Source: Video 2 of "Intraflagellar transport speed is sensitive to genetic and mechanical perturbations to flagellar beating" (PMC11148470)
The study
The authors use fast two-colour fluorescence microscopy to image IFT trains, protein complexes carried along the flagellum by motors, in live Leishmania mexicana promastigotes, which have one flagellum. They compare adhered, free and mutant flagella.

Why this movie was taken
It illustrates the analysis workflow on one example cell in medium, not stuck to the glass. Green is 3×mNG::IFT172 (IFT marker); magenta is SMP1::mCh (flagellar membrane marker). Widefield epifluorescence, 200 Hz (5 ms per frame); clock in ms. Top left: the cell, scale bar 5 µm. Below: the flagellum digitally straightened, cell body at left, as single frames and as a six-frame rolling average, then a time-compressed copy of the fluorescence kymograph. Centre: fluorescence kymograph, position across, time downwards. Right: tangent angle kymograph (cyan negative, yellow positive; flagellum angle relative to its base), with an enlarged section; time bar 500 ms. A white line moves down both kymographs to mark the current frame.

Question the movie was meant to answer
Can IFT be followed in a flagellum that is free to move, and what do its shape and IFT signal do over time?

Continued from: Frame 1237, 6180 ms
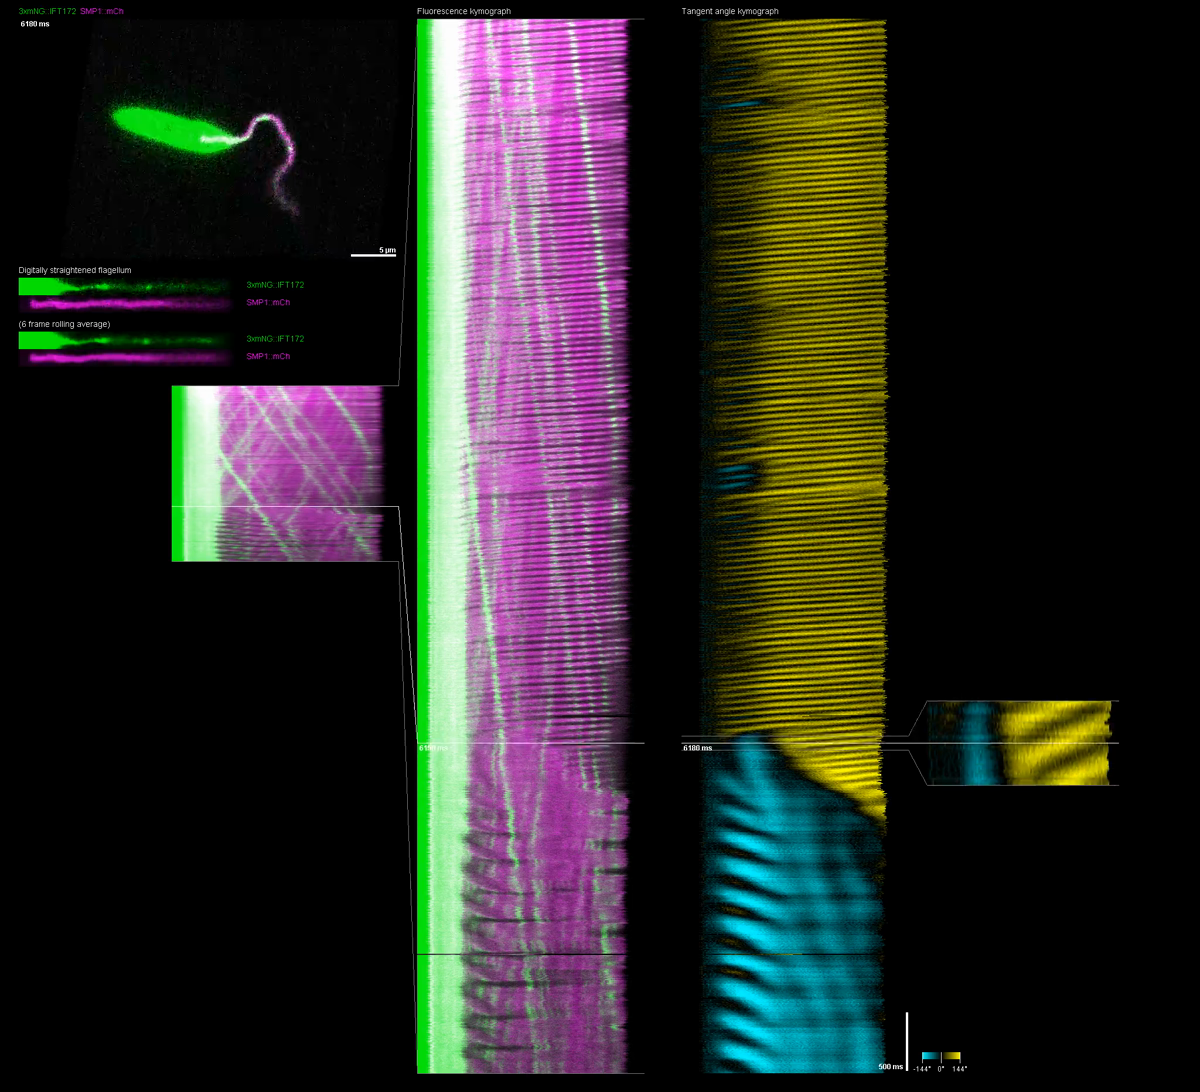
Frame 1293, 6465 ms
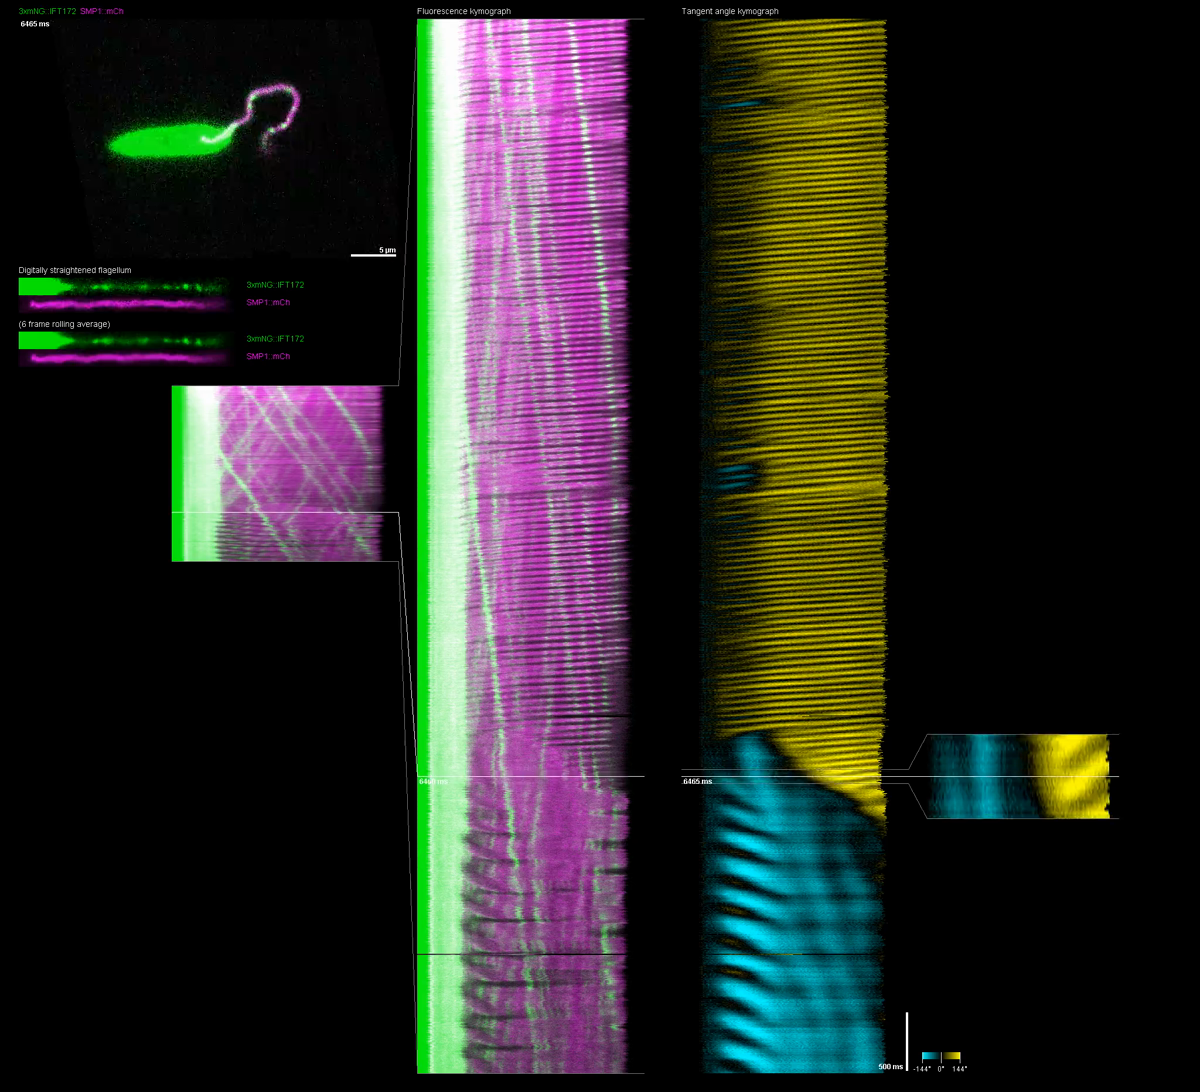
The proximal axoneme has stopped its old beat and holds a reverse bend, which is spreading tipward into the beating region. The distal axoneme makes about five more tip-to-base beats, but these fade at the bend. The limit of the waves moves roughly 3–4 µm, or 10–13 µm/s, so about the last 8 µm still beats. The widening arch carries the distal flagellum back toward the cell as a hook. The sign change only marks the arch's crest, because angles are cumulative; the missing stripes better show that the old oscillation has gone there. Probably dyneins on one side stay favoured while the bend spreads.

The quiet does not last at the base: from about 6.4 s a new bend starts there and begins to move outward, while opposite waves still run at the tip. Old waves are therefore blocked distally as new ones start proximally, the sequence described in other *Leishmania* cells [PMC7595685].

The tracked IFT172 train gains about 0.3 µm through the quiet region, while a train farther out returns toward the base at about 1.5 µm/s, so motors of both directions need no beating around them.

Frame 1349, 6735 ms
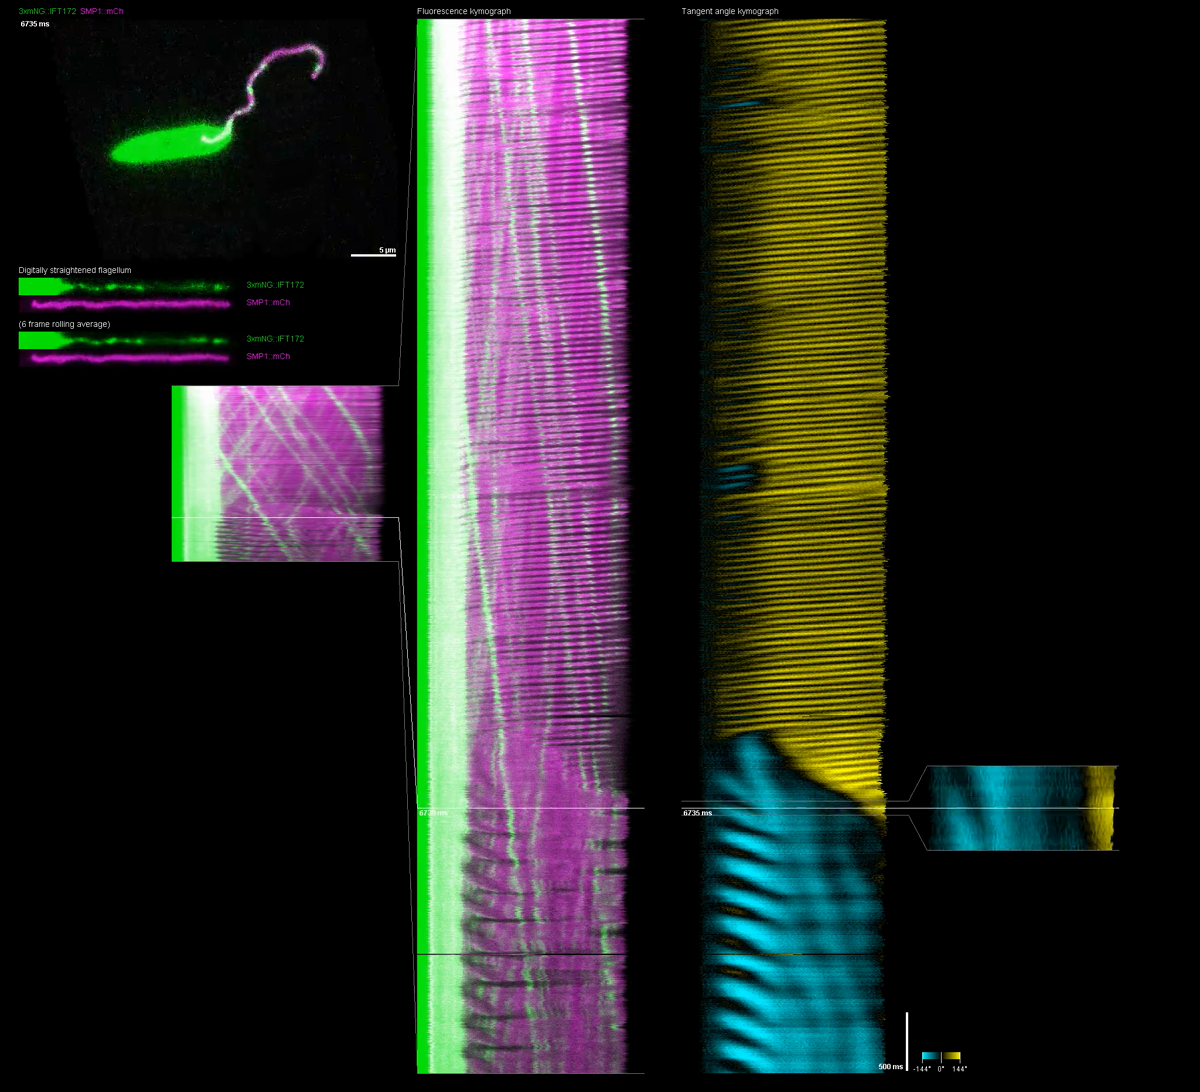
The last of the forward-swimming beat dies out as slow base-to-tip bending takes over. About two more strong tip-to-base waves cross the distal flagellum, and after roughly 6.6 s only weak, slower bending remains in the last 3 µm. The spreading reverse bend has itself sped up, to about 25 µm/s, so it overtakes the waves and confines them to an ever shorter tip. The arch then opens outward, and the hook unrolls until only about the last 3 µm keeps positive angles.

Near the base, the stripes now tilt the other way. The bend that began at about 6.4 s moves outward, and a stronger one follows from about 6.7 s. For some 0.2 s, then, new waves start at the base while old ones still start near the tip, with a quiet region between them, so the two ends of one axoneme can run opposite programmes. cAMP is the best-supported candidate for the switch in *Leishmania* [PMC5110981], but it is not measured here.

The tracked IFT172 train gains another 0.4–0.5 µm through both changes. SMP1 is now sharp to the tip, with IFT172 spots close to it, as the end comes back into focus.

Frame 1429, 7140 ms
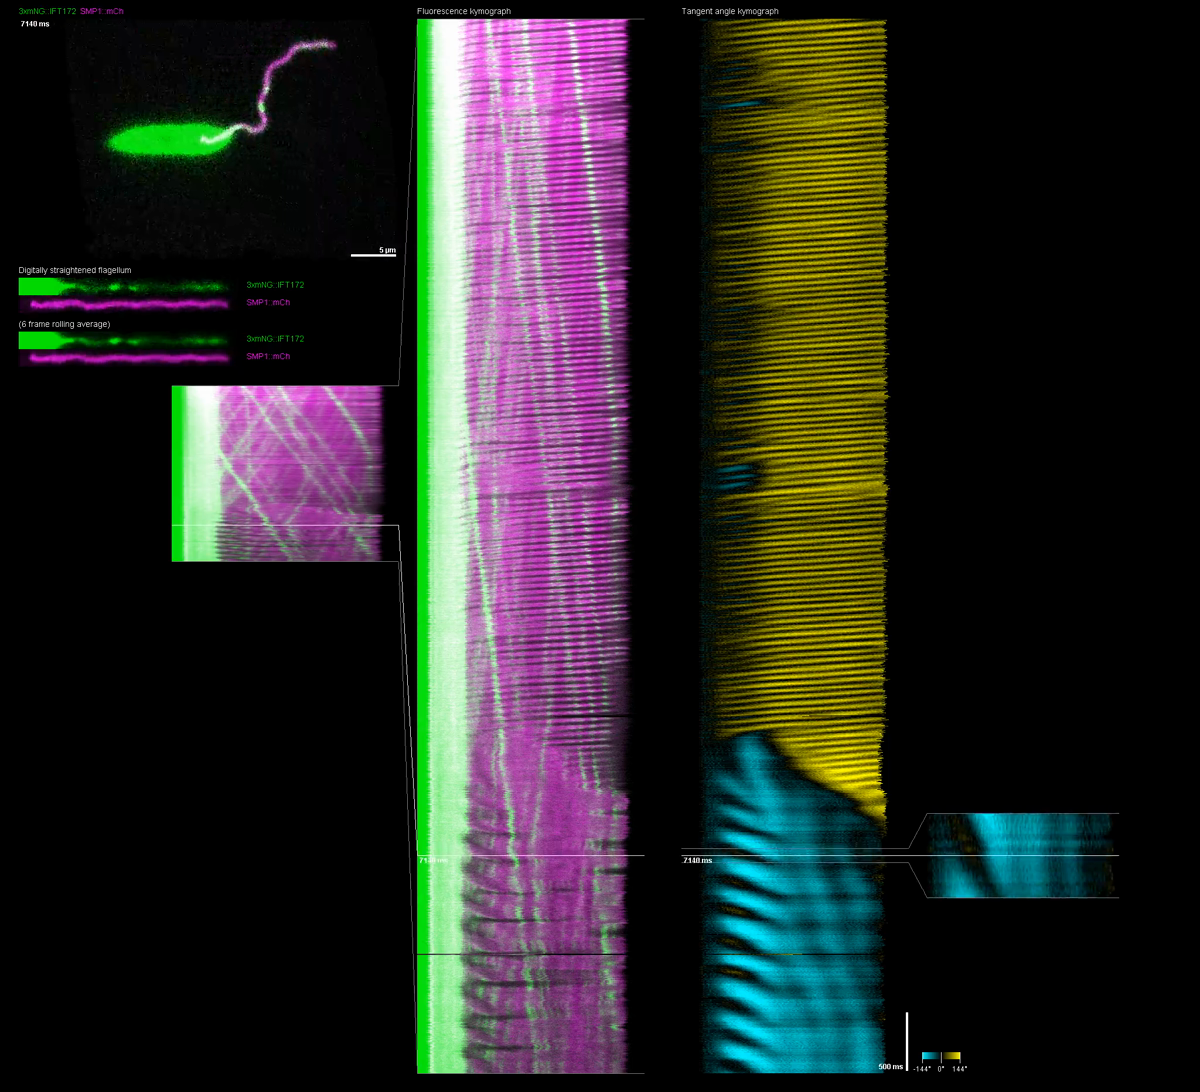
The axoneme has now established its second mode, a slow, asymmetric base-to-tip beat. About two cycles pass roughly 215 ms apart, near 4.6 per second against 17–18 before, and each bend travels outward at about 40 µm/s. The last hooked stretch at the tip straightens by about 6.9 s, completing the old bend's release.

The proximal shaft swings from strongly negative angles back to near zero, slightly positive by about 7.1 s, and the swings deepen from cycle to cycle, so the new beat is growing while still biased to one side. This fits a reorienting stroke, yet the cell body keeps nearly the same angle to the borders of the original image, so no turning shows here. Distal angles vary far less, so the waves weaken outward; perhaps distal dyneins barely sustain them, or viscous drag damps the bends.

The tracked IFT172 train gains about another 0.5 µm, although the proximal shaft now swings widely. The inbound train farther out reaches about 7.1 s still moving toward the base. Motors of both directions therefore tolerate either wave direction. Distal spots remain, without a resolved turnaround.

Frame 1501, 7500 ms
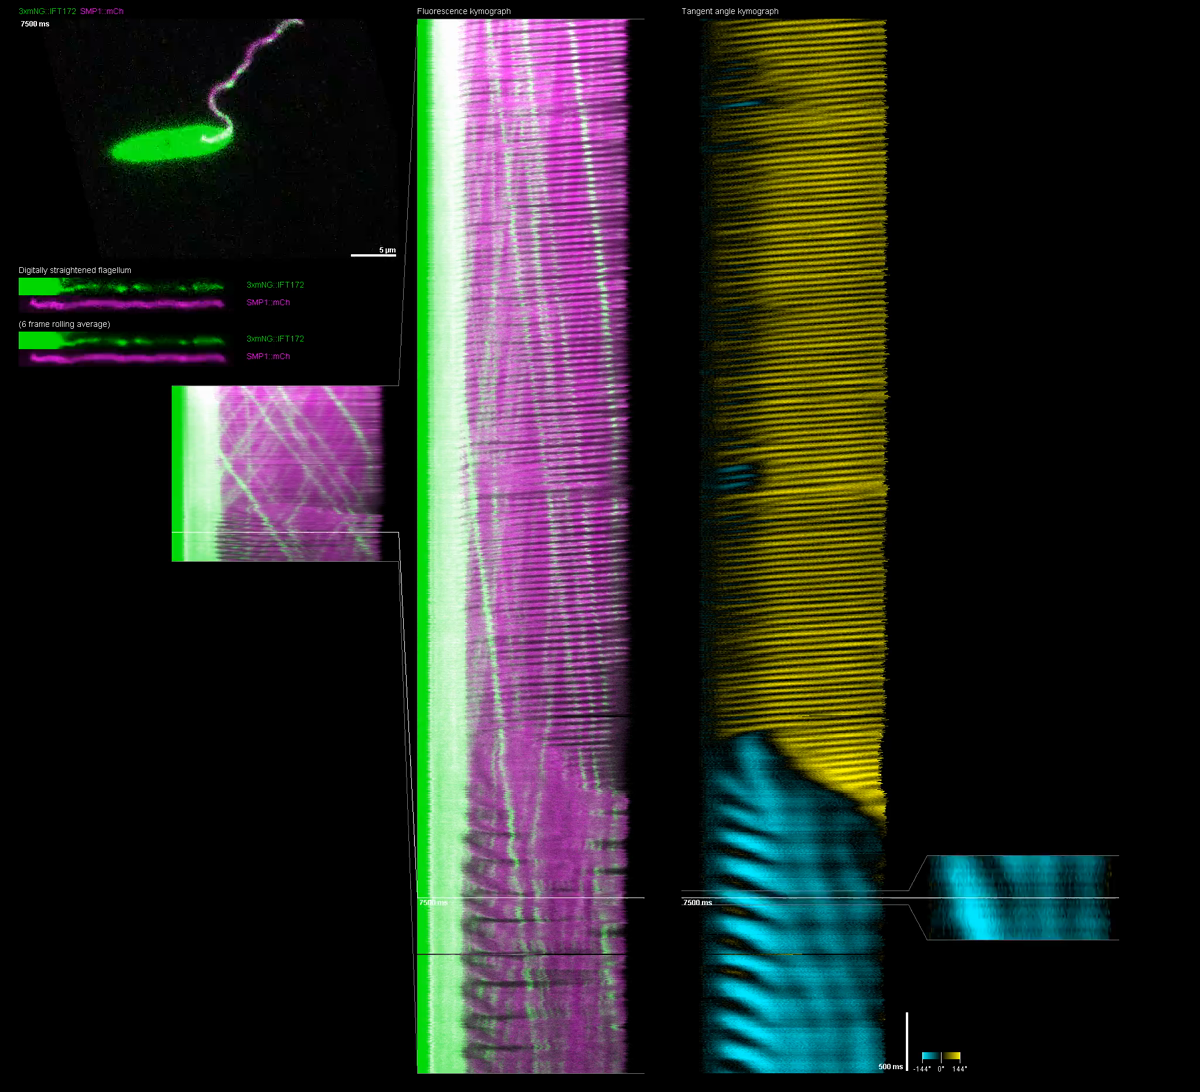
The axoneme repeats its slow base-to-tip stroke about one and a half times. Strongly negative proximal bends recur at about 7.24 and 7.49 s, with near-zero angles between them at about 7.11 and 7.36 s. The cycle has lengthened to about 250 ms, four per second. Each bend builds at the base, then travels outward and weakens, while the distal shaft keeps a modest negative angle. The stroke thus remains one-sided, probably because dynein activity alternates around a lasting bias instead of around zero.

The cell body tilts as the proximal flagellum arches, but the image borders tilt with it by a similar angle. Most of this tilt is therefore realignment to the flagellar base, and real reorientation of the cell is not demonstrated.

The tracked IFT172 train gains about another 0.5 µm, although its track now wobbles with the beat. Changing focus or tracing of the sharp bends can explain this wobble without the train pausing. The tip leaves the displayed panel, but the straightened flagellum still carries it, with SMP1 bright to the end. There, an inbound train moves away from the tip at about 1.5 µm/s, so return traffic also runs during this beat.

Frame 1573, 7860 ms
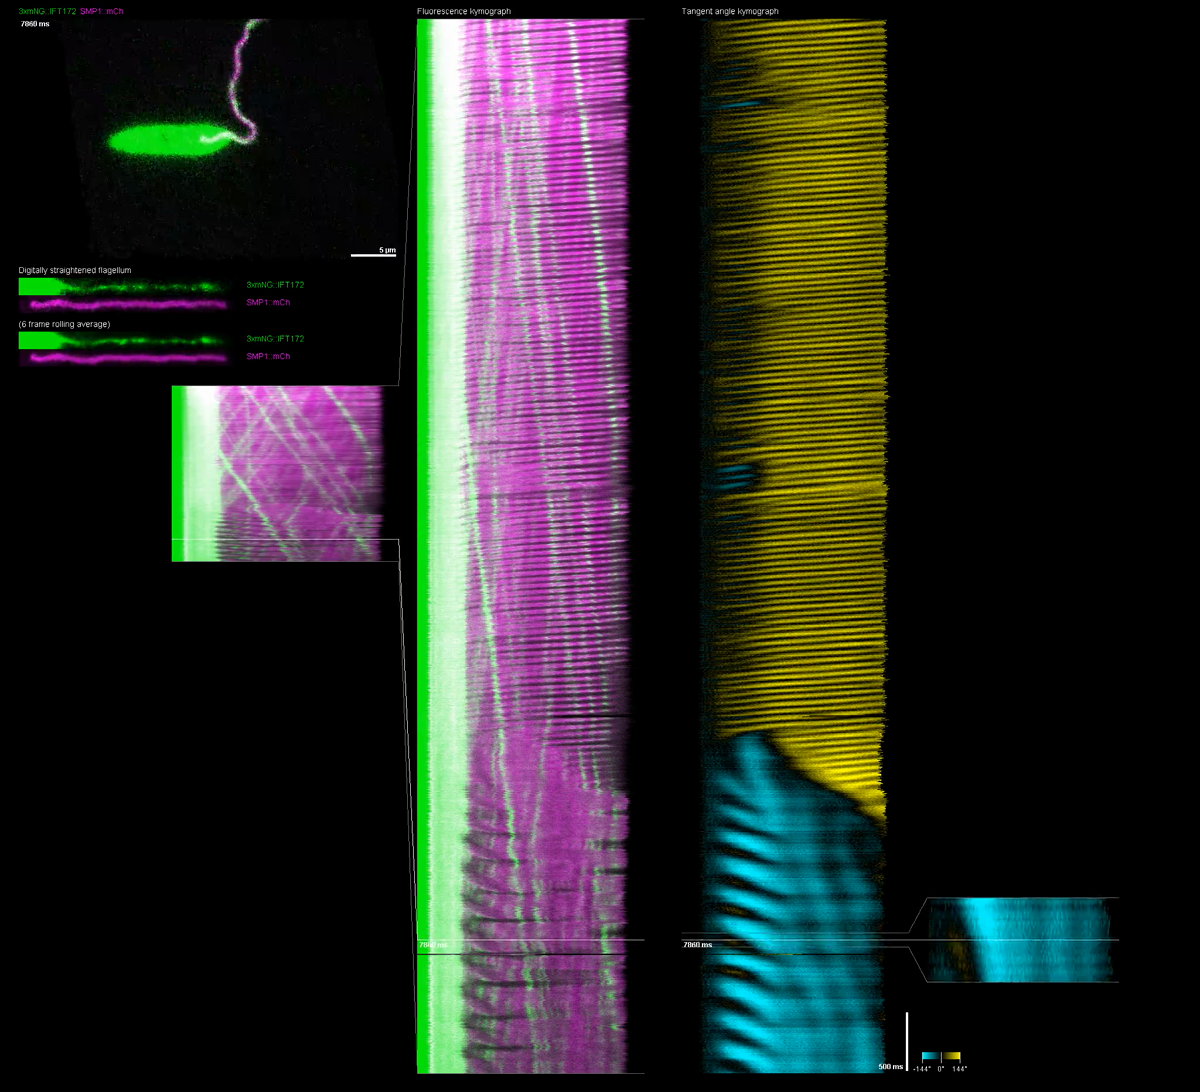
The axoneme repeats its slow base-to-tip stroke for another one and a half cycles at about four per second, so this mode is now regular. A negative bend forms near the base, moves outward at roughly 35–40 µm/s, and a new one replaces it from about 7.68 s. Between them, at 7.62 and 7.88 s, the proximal shaft crosses zero to slightly positive angles before turning sharply back, leaving the distal flagellum almost perpendicular to the cell. The reverse swing is therefore real but much the weaker of the two, supporting alternating dynein activity around a lasting bias.

The tracked IFT172 train probably gains about 0.4–0.5 µm, or some 0.36 µm per stroke, against roughly 0.08 µm per forward beat. Its pace thus appears set by its motors, not by beat rate. Another spot about 2 µm ahead of it drifts slowly tipward. It lies where the earlier inbound train was last seen, so it may be a separate train or that one reversing. Near the tip, one train moves outward and another inward, so two-way traffic persists under this beat.

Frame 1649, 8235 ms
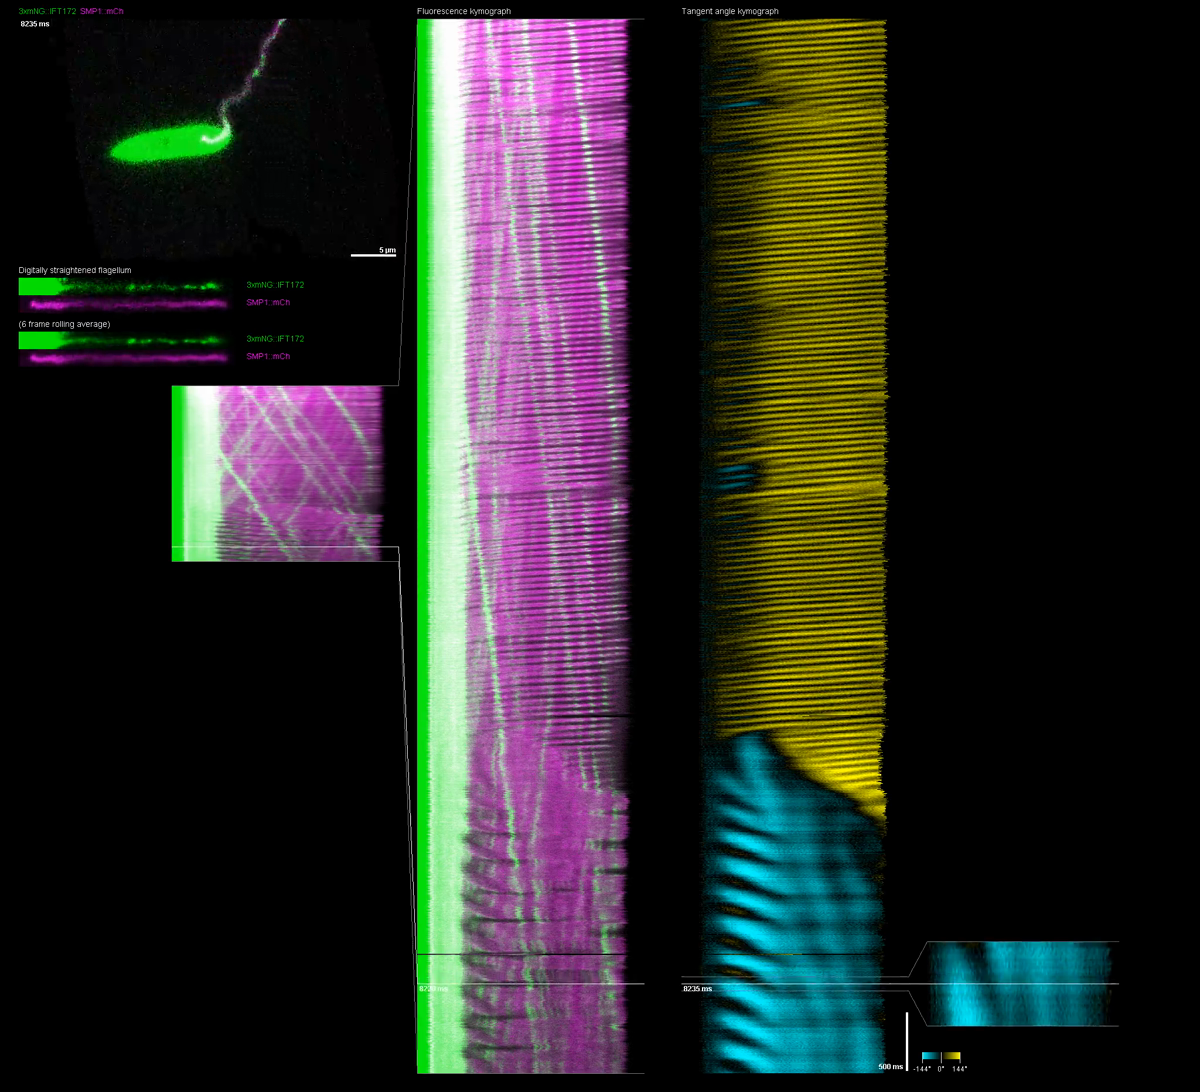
The axoneme repeats its base-to-tip stroke for another one and a half cycles with no change of mode. Matching shapes recur about 255 ms apart, near four strokes per second. The weak reverse bend also travels: near-zero to slightly positive angles at the base at 7.86 and 8.12 s move outward, while a new strongly negative bend builds behind them by 7.98 and 8.24 s. Both halves of the cycle therefore propagate, which supports alternating dynein activity around a lasting bias more than a one-sided pulse followed by passive recoil.

As the new bend builds, the shaft swings from nearly perpendicular to obliquely forward, and IFT172 and SMP1 blur together there. This recurs at the same stroke phase, so fast or out-of-plane motion is likelier than train loss; the thin kymograph gap near 7.98 s is failed tracing of the shaft.

In the compressed kymograph, the tracked IFT172 train keeps its straight course at about 1.4 µm/s, gaining roughly 0.5 µm. Averaged over strokes, it shows no pause, supporting beat-linked focus or tracing changes as the cause of its wobble. A more distal train also continues outward, but its arrival at the tip is not resolved.

